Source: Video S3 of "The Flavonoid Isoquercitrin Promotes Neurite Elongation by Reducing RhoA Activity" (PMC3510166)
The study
The authors grow NG108-15 cells, a mouse neuroblastoma/rat glioma hybrid line, with or without the plant flavonoid isoquercitrin, alone or with drugs that act on Rho signalling. They follow cell shape, proliferation and RhoA activity.

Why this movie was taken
It is the isoquercitrin-alone condition (40 µM) in a set of time-lapse movies that also includes a control and other treatments. Cells were seeded at 10,000 per cm² on a laminin-coated surface in medium with 10% serum; the drug was added about one hour after seeding, and the caption says filming also began one hour after seeding. Single greyscale panel from a Cell-IQ live imaging system, with no fluorescent marker. The caption gives 48 h of filming; the printed clock starts at 0 h and reads 46 h 30 min in the last usable frame. Frame interval not stated for this movie; no scale bar seen in the two frames checked.

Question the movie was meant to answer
What happens to the shape and number of the cells over about two days in isoquercitrin?

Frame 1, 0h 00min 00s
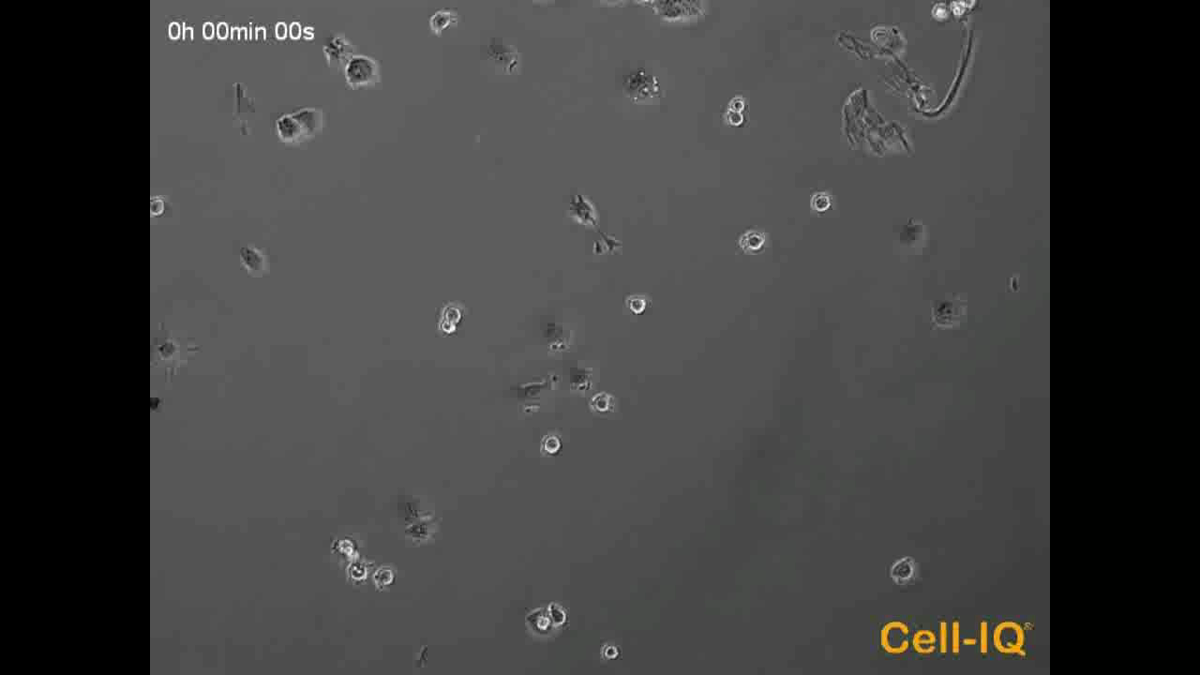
NG108-15 cells, a neuroblastoma/glioma hybrid line, are settling onto laminin about an hour after seeding, so their present shapes mostly report attachment rather than any effect of isoquercitrin, which has only just been added. In cells like these, integrins grip laminin while Rac and Cdc42 promote actin-driven lamellipodia and filopodia. RhoA, through ROCK and myosin II, opposes this by raising contractility, which rounds cells and retracts neurites. Serum supports division, and its lysophospholipids are known to activate RhoA in neural cells. RhoA also helps build the contractile ring of cytokinesis, so altering its activity could affect both shape and number. The movie asks whether cells in the flavonoid extend neurites, keep dividing, or both.

The population is sparse and unevenly spread. Many cells are still round and phase-bright, which fits weak attachment, although a mitotic cell would look similar. Others have flattened into thin, dark bodies, some with spiky margins that are probably filopodia or early adhesions. One cell near the centre already has a slender process ending in a fan, resembling a short neurite with a growth cone. Several round cells sit in pairs or small clusters; a single frame cannot tell recent daughters from cells that landed together.

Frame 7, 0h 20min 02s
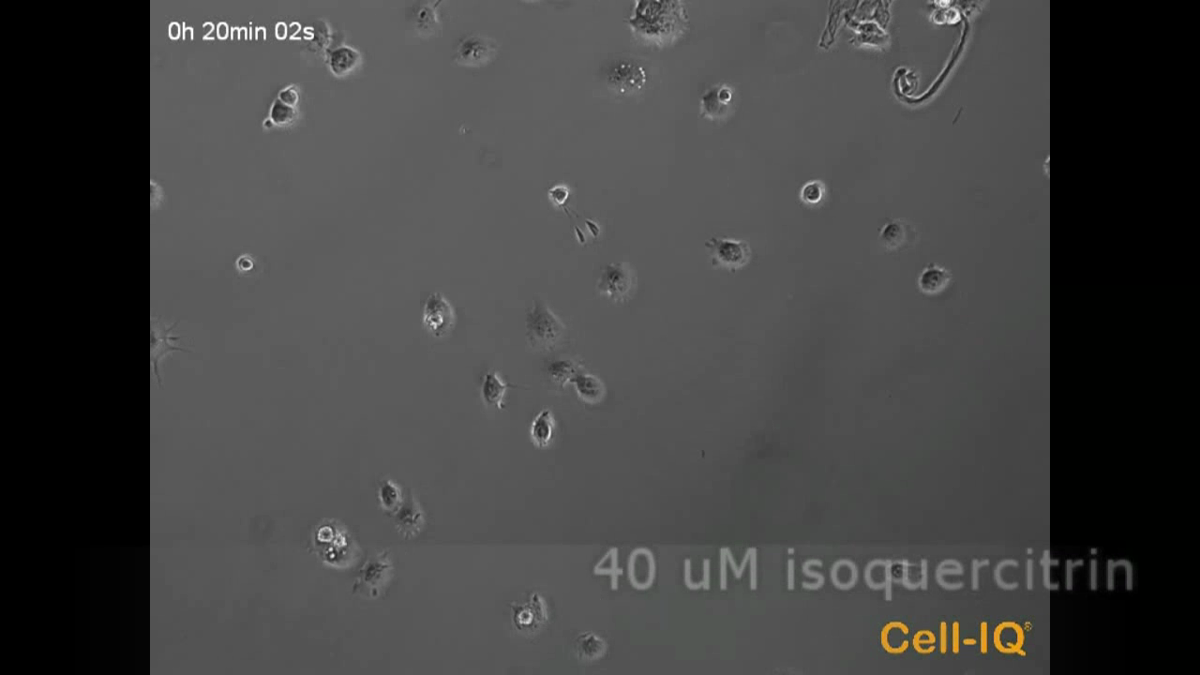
The cells are spreading on laminin: within the first ten minutes, several round, phase-bright cells in the centre and right of the field flatten into thin, dark bodies, and by 20 minutes many have short spikes around their margins. These cells flatten without visibly dividing, so their earlier roundness fits incomplete attachment better than mitosis. The speed suggests integrin engagement driving Rac- and Cdc42-dependent actin assembly. Spreading is mostly all-round, without the polarity a neurite needs.

Not every cell follows. One upper-right cell stays round, while a flattened cell on the left becomes small and bright, probably through contraction or loss of adhesion. The cell with the process also rounds its body while the forked end persists, so anchored tips may be resisting a pulling soma. That makes a retraction fibre or tail as plausible as the growing neurite suggested earlier. Ordinary plating could explain all of this, so no isoquercitrin effect can be inferred yet.

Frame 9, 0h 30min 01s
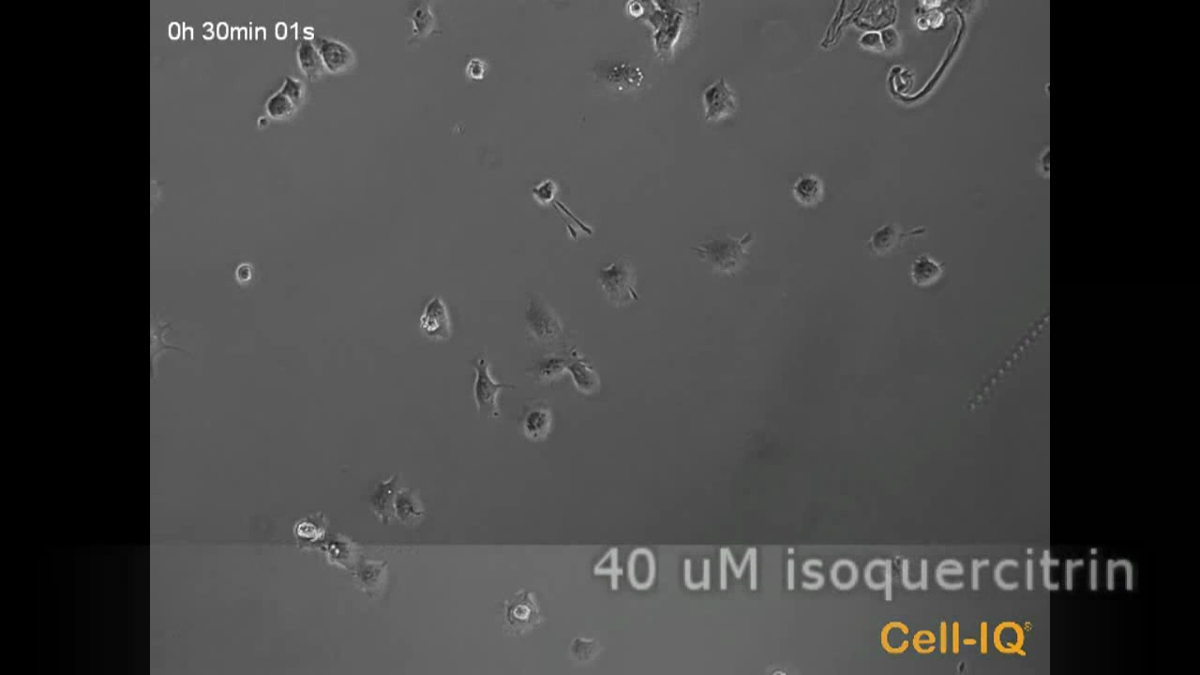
The cells are beginning to break symmetry: spreading is giving way, in some, to local protrusion. Near the centre, one compact cell stretches into an angular, multi-pointed body. On the right, another extends a short process with a small swollen tip, and a neighbour's margin gathers into spikes on opposite sides. Local Rac/Cdc42-driven actin assembly, stabilised by laminin adhesions, probably favours these sites. Whether they become neurites depends on whether they persist and lengthen.

Adhesion remains uneven. The upper-right cell that had stayed round is now darker and flatter, so it was a late attacher, while a small cell on the left is still round. Near the top, a spread cell has drawn in to a compact, bright body, showing that contraction can still reverse spreading. The forked process stays attached as its soma shifts away, which keeps a tethered tail plausible. No division is evident, and ordinary attachment still explains these changes without a drug effect.

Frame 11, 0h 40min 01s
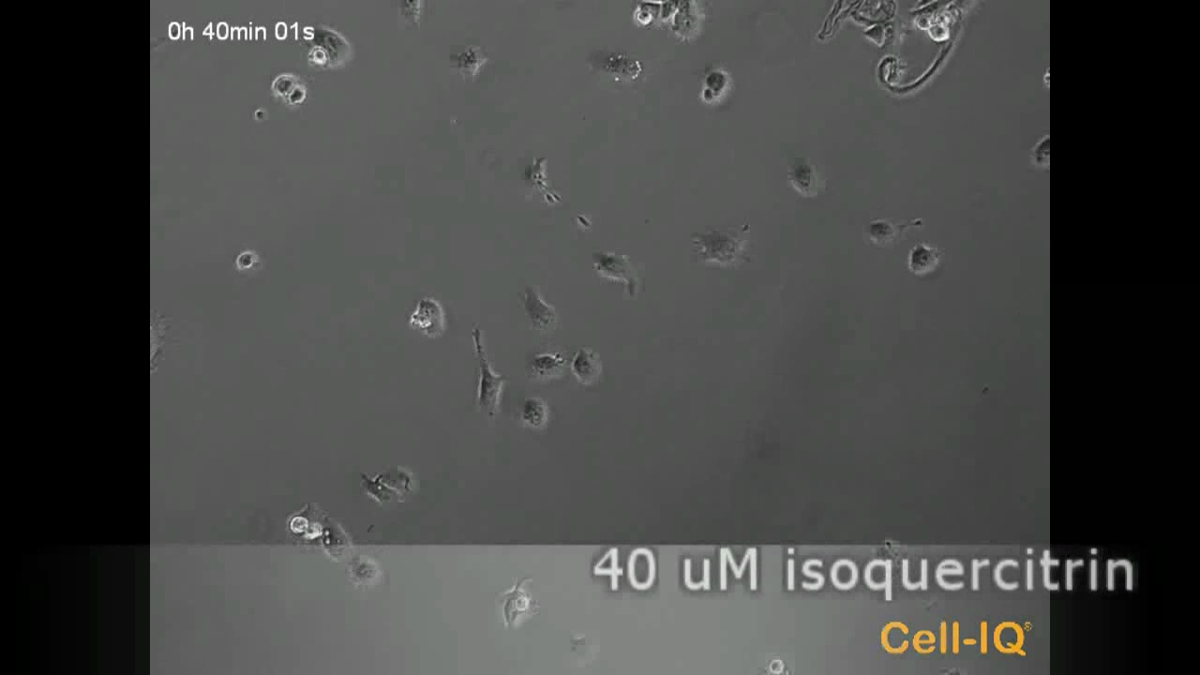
The cells are moving from multipolar to polarised shapes. The angular cell near the centre, which had several short points, now puts most of its extension into one process about as long as its body, while its side spike has shrunk. One site has probably won the competition for actin assembly and adhesion, perhaps with microtubules entering it, but ten minutes of growth does not make it a stable neurite. Nearby, a rounded cell becomes elongated with a short tail, and two touching cells separate, so migration is as likely as neurite outgrowth. The bulb-tipped process on the right persists.

The forked process has broken up: its soma has pulled away, leaving a fragment on the laminin. This favours a tethered tail over the neurite first suggested. Contractility also remains active elsewhere: the compact cell near the top has respread, while a spread neighbour has rounded up. No division is clear, and an isoquercitrin effect still cannot be separated from plating.

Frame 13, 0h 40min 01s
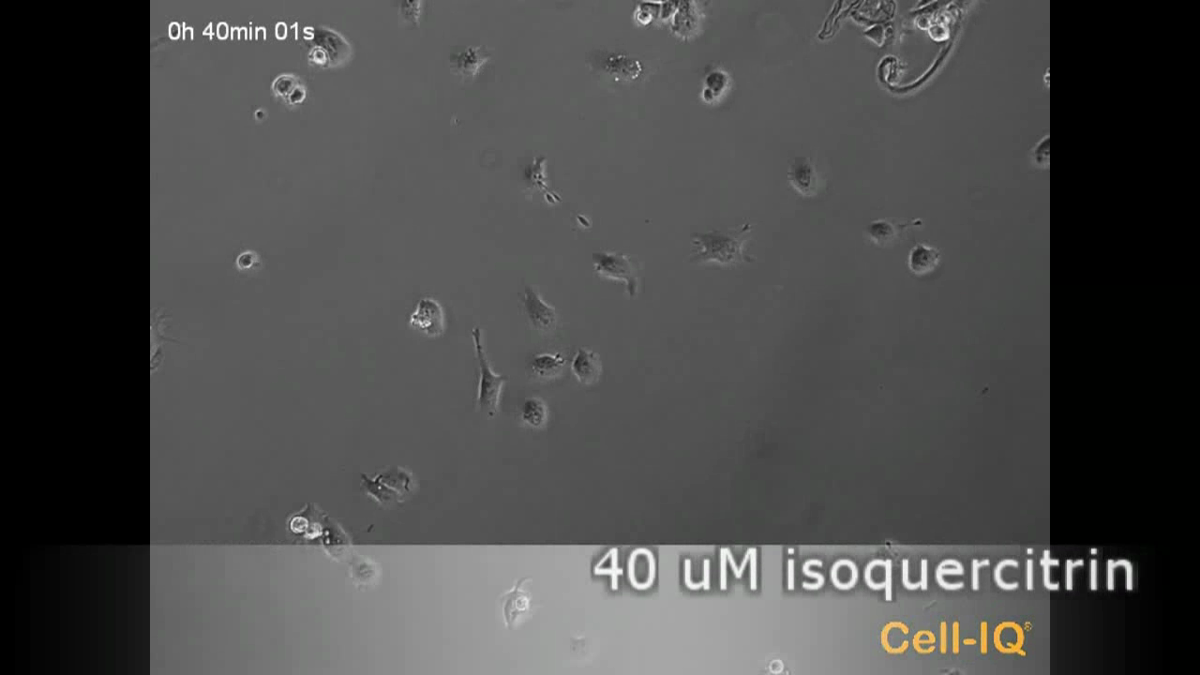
The cells have not measurably advanced: the clock still reads 40 minutes, and every body and process holds its place, so the slightly crisper outlines are better image rendering rather than new growth or an isoquercitrin response.

The clearer view does refine the picture of adhesion. The spread cell right of centre has several pointed corners with inward-curving edges between them, as expected when actomyosin tension pulls on a few anchored sites. It is still multipolar, whereas the cell near the centre-left already has one dominant process, so polarisation is not synchronous across the population.

The two neighbours described earlier as separating still seem to be joined by a faint thread. This is probably a retraction fibre or filopodial contact; a bridge left from division is possible, but no cleavage was seen, so the pair cannot be counted as daughters.

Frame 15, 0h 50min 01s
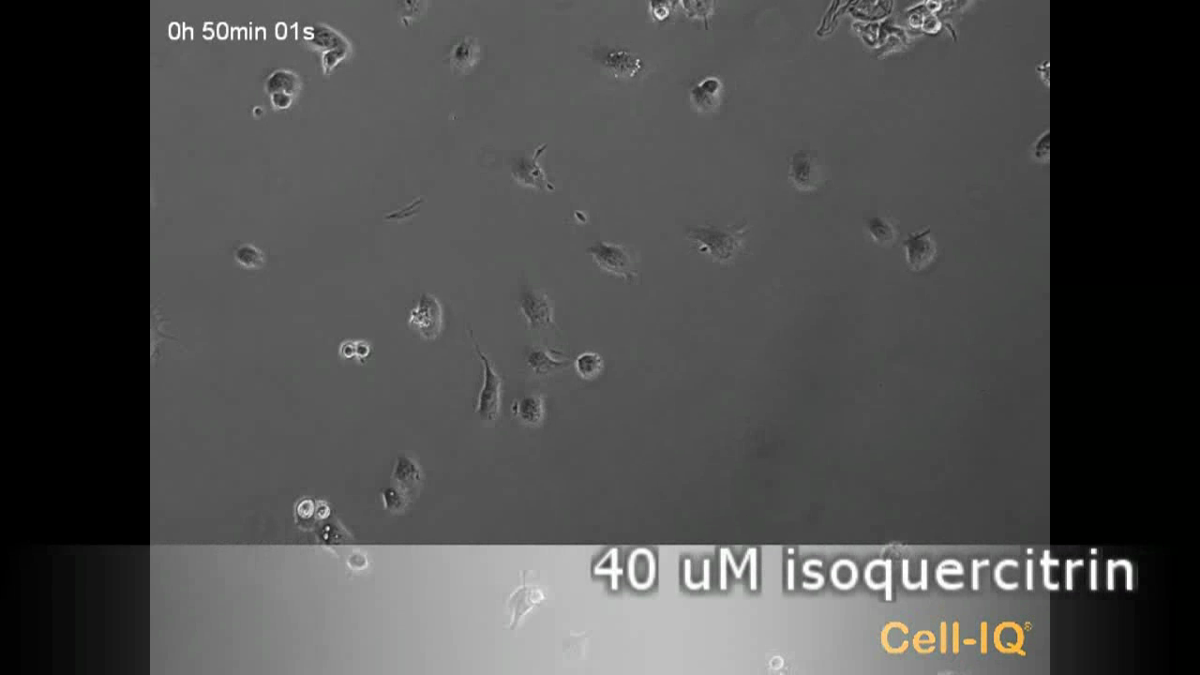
The cells are still testing protrusions rather than committing to neurites. The bulb-tipped process on the right is no longer extended and its neighbour now bears a short spike, while the tailed cell near the centre has drawn its tail in. Loss within ten minutes suggests weak adhesion or local actomyosin contraction. The dominant process at centre-left survives, but its blunt end has tapered to a fine thread with little gain in reach, so thinning under tension is as likely as growth.

Adhesion also remains reversible. The small round cell far left has flattened, yet one of the separated pair has rounded into a bright sphere as its neighbour points a short process toward it. That cell could be entering mitosis, but contraction or detachment would look the same. A bright doublet now sits on previously empty substrate at left; it probably drifted in, so it cannot be counted as a division here. Nothing yet distinguishes an isoquercitrin effect from plating.

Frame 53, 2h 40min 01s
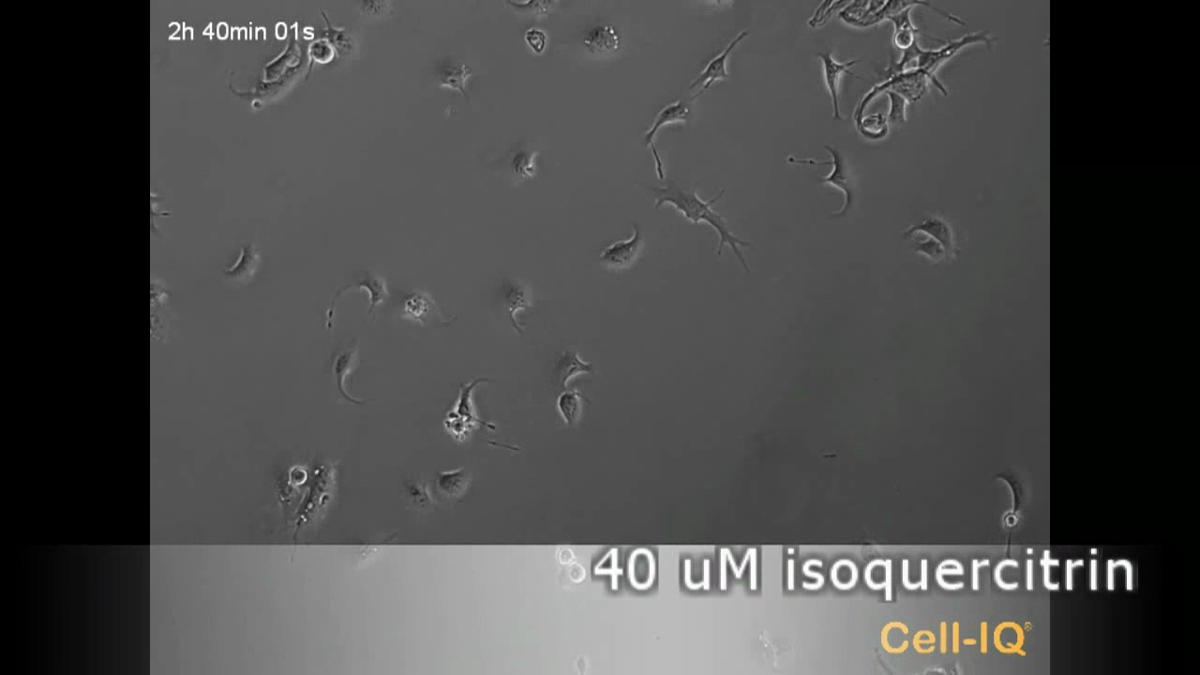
The cells are now converting spread bodies into long processes, still with frequent reversals. The stellate cell right of centre has lengthened and branched its arms, two spindle cells above it form a chain, and cells at the upper-right clump send out thick extensions. Local actin assembly is probably outpacing RhoA/ROCK contraction at these sites, although laminin alone could drive this without the drug.

The left-hand doublet flattened within ten minutes, formed two linked cells with a long arched process, then separated. These were therefore two viable cells, but whether they were sisters remains unknown. The bright sphere near the centre flattened again with no visible division, so contraction or weak adhesion now fits better than mitosis.

The dominant-process cell at centre-left lost its extension by about two hours, rounded, and now looks blebbed. Early apoptosis or strong cortical contraction would fit; blebbing is known to need actomyosin, arguing against uniform loss of contractility. Its neighbour sent out a long process and left a detached thread behind, probably a broken retraction tail.

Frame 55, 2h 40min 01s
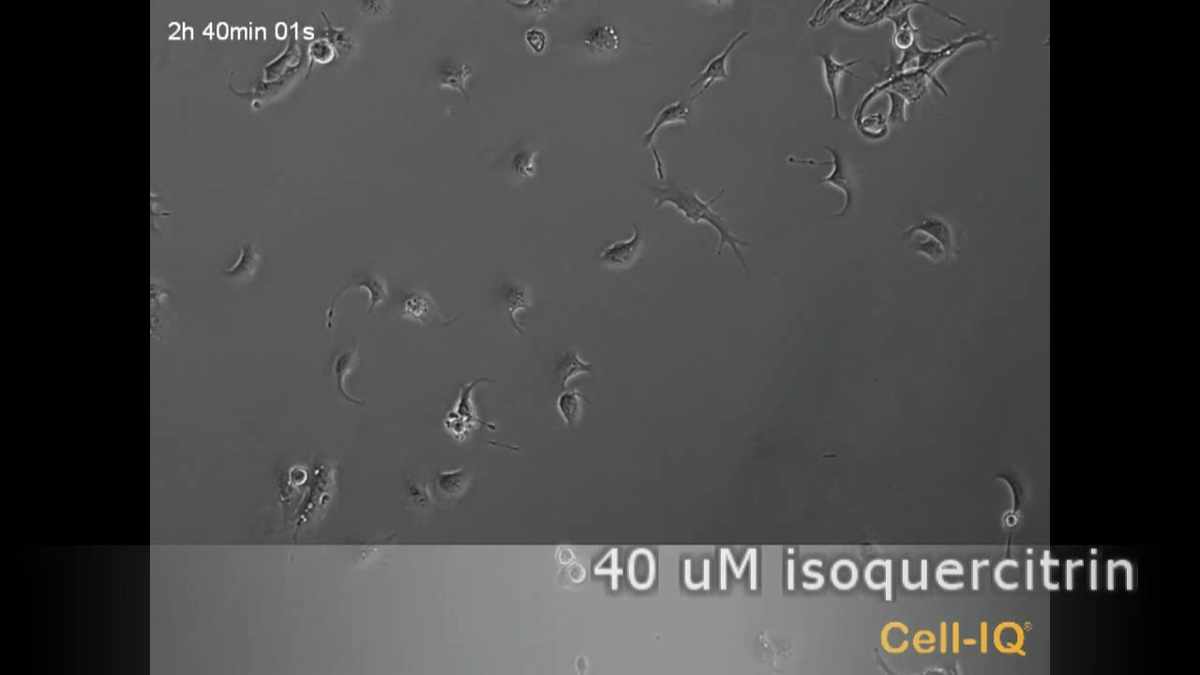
The cells have not advanced: the clock still reads 2 h 40 min and every body, process and thread is in the same place, so this frame adds no evidence of growth, division or response to isoquercitrin.

The held view does show how mixed the population is. The blebbed cell touching its elongated neighbour is not alone, because a cell up and to its left also has a knobbly, phase-bright body yet keeps a thin tail on the laminin. Two such cells suggest that strong cortical contraction or stress affects more than one cell, but a still image cannot separate dynamic blebbing from vacuoles or early apoptosis. Several other cells have smoothly concave edges between anchored points, as expected if actomyosin still pulls inward while their processes hold. Protrusion and contraction therefore coexist, and the drug's contribution cannot be judged without the control.

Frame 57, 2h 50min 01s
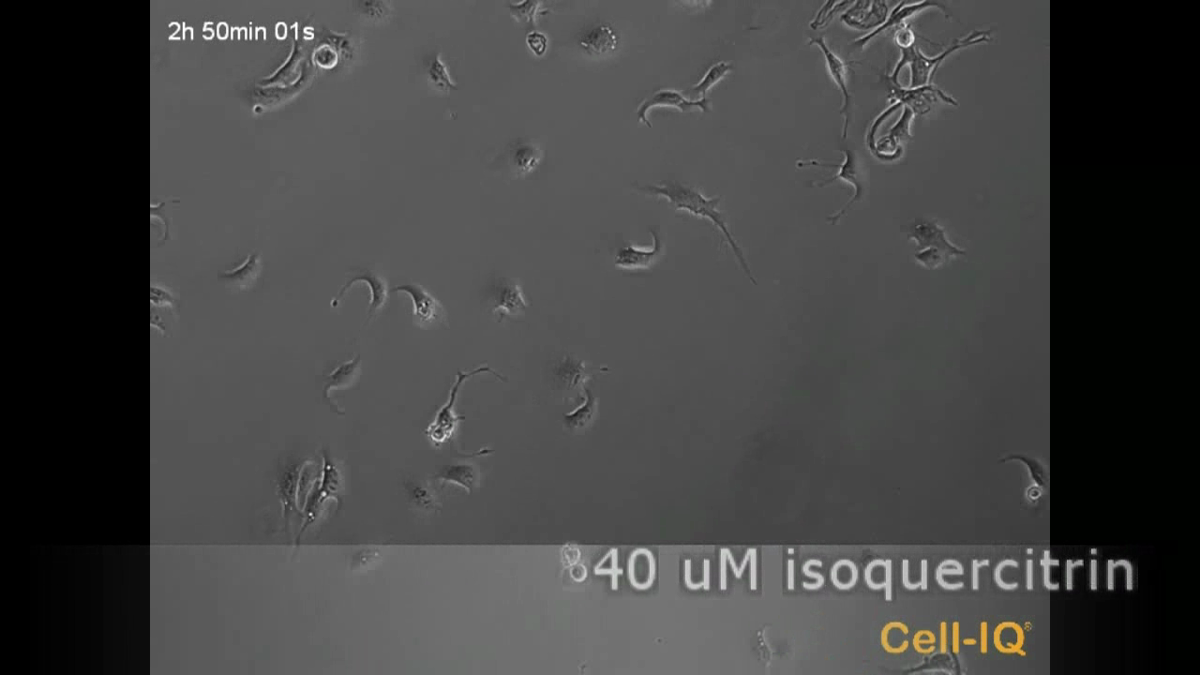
The cells are now trimming branches and rotating their polarity rather than simply adding length. The stellate cell right of centre draws in most of its side arms and carries one long, tapering process, whose tip reaches slightly farther than its former branches. Protrusion has probably concentrated at one adhesive site while actomyosin withdraws the others. The lower spindle cell does the opposite: it withdraws its long tail and turns beside its neighbour, so length alone still does not identify a stable neurite.

The knobbly cell up and to the left of the blebbed pair smooths, loses its tail and sends a curved process from its opposite side. Reversible cortical contraction therefore fits it better than the early apoptosis I raised. In the blebbed pair, one end stays lumpy as the process at the other lengthens and kinks; two cells or one polarised cell is now unclear. No division is visible, and a drug effect remains unproven.

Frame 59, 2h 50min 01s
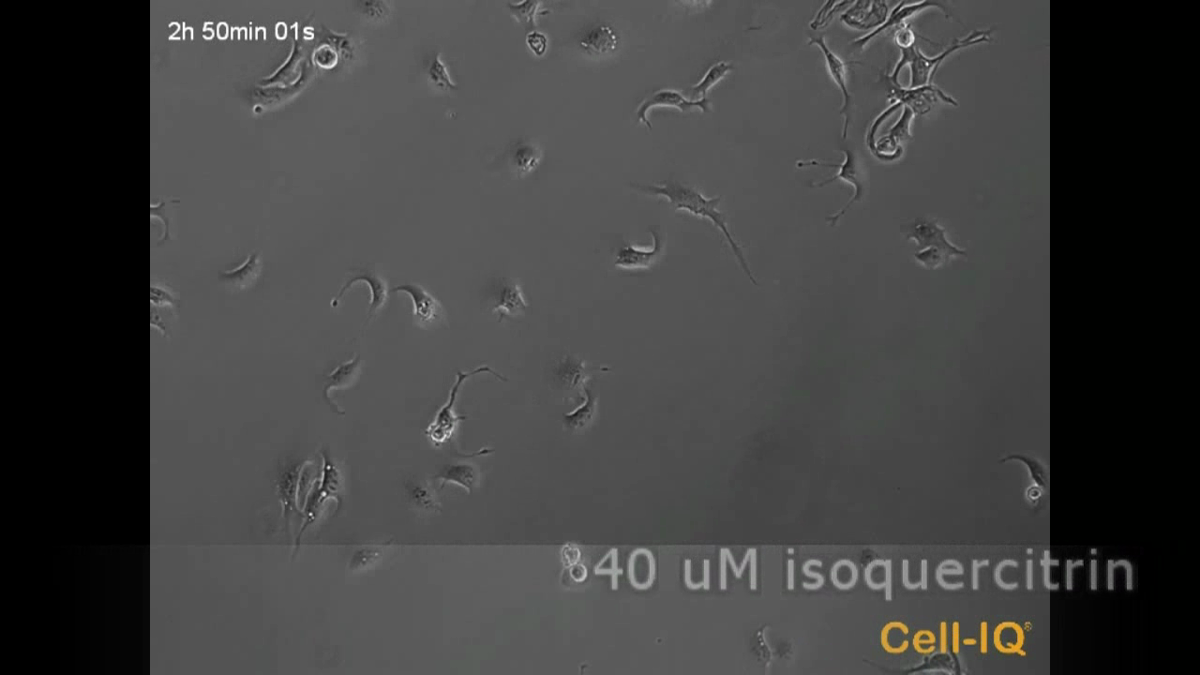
The cells have not advanced: the clock still reads 2 h 50 min and bodies and processes hold their positions. The slightly clearer view of faint threads is an image-rendering change, not growth, so this frame adds nothing on division or the isoquercitrin response.

The held view does show a faint thread running from the arched cell at left toward the tailed cell below it. This is probably a retraction fibre or a fine contact left as cells moved apart, and it does not establish that they are sisters. Toward the bottom, two round, phase-bright cells touch, one smooth and the other lumpy, while most cells around them have flattened. Until about 2 h this was a spread cell carrying a smaller round companion, and the spread cell drew in by 2 h 10 min. The pair therefore probably formed by rounding rather than by cleavage, although its roundness alone cannot say whether either cell is contracting, loosely attached or entering mitosis.

